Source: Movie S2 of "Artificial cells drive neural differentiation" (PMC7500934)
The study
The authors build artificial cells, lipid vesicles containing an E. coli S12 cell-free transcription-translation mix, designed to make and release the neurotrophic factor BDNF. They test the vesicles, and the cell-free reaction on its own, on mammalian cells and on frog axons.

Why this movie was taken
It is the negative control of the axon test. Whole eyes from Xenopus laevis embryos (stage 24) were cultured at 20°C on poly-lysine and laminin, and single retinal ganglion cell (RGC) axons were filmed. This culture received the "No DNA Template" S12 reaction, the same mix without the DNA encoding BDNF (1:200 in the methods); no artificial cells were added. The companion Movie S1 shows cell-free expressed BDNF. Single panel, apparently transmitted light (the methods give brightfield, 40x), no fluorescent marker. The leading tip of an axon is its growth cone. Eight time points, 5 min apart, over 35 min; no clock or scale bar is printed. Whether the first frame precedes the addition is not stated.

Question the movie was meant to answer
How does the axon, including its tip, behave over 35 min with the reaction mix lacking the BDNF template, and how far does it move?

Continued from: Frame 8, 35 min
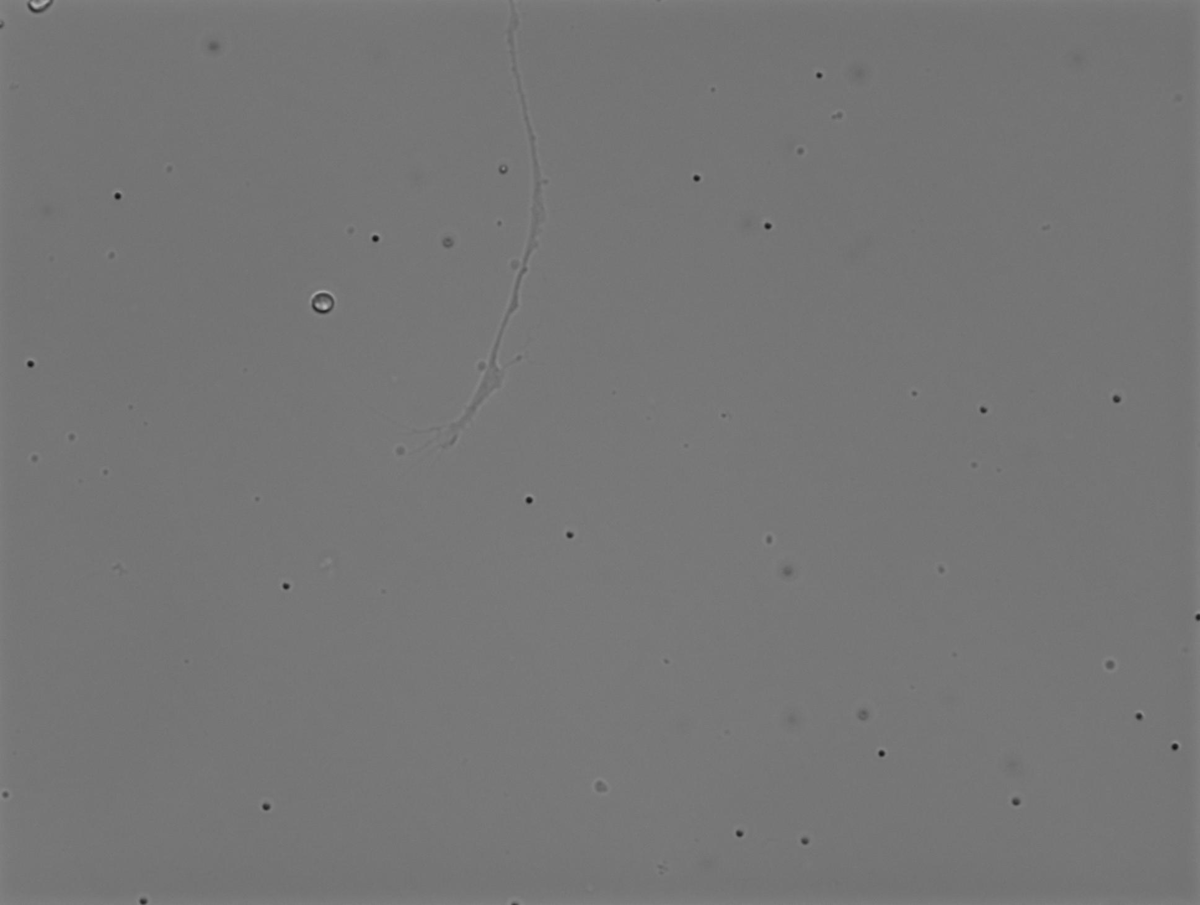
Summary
A Xenopus RGC axon extends when actin-driven filopodia grip laminin and microtubules consolidate a favoured process, while actomyosin withdraws others. That machinery is known from other work; this movie is unlabelled. At 0 min the intact axon ended in filopodia biased to one side. It made its largest advance by 5 min, slowed in a fork at 10 min and fanned out again at 15 min. By 20 min one tapered process on the turning side dominated, and by 25 min the axon had thickened into it while a long fine process curved ahead. That process had withdrawn by 30 min, and at 35 min filopodia were exploring again with little further gain. Meanwhile the shaft behind the tip slid toward the inside of its curve, mostly in steps by 15 min and at 35 min, by about a quarter of the large refractile cell's diameter. Membrane left where the growth cone began was drawn into a veil and then a thin side process, while fine threads beyond it stayed fixed, as retraction fibres would.

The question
The axon survives and remains motile for 35 min without BDNF template, alternating advance, pausing and partial withdrawal. Comparing 0 and 35 min, its thicker tip advances roughly one diameter of the large refractile cell, a rough estimate because the tip's edge is poorly defined. Nearly half of that comes in the first 5 min; the farthest fine reach, at 25 min, is temporary. The movie answers behaviour clearly for this axon, but distance only partly, since no scale bar is printed. In the companion movie with cell-free BDNF, the axon's thicker tip goes about 1.4 to 1.7 times as far in as many frames, if magnification and interval are the same. With one axon each and uncertain timing of addition, that cannot establish a BDNF effect or show whether the mix slows growth.

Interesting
1. The veil occupies the growth cone's position at 0 min, and by 35 min a thin side process still reaches back to threads fixed there since 15 min. It is probably a growth-cone remnant held by old adhesions while tension straightens the shaft; whether it could become a branch is open. Confidence is fairly high for anchorage, low for fate. The BDNF axon also leaves fine threads, so this needs no BDNF template. Imaging actin, paxillin and microtubules for hours would test it.

2. The axon bends to the side favoured by its first filopodia, clockwise as displayed. Neurites of hippocampal neurons grow with a clockwise bias on flat substrates, driven by right-screw rotation of filopodia (PMC5736583). Uneven laminin could do the same, and the axon in the companion movie bends the other way, so any such bias is not strict here. The bend is clear, its cause unknown. Many axons on uniform laminin, with myosin inhibition and checked image orientation, would separate these.

3. The small refractile body beside the axon, in place from 0 min, goes from oval to nearly round, with most of the change by 10 min and again by 25 min. Its short axis widens while its long axis shortens, its area hardly changes and its internal pattern shifts, so rolling or tilting fits better than osmotic swelling; focus may contribute. Confidence is moderate. Focal stacks with a membrane dye would decide.

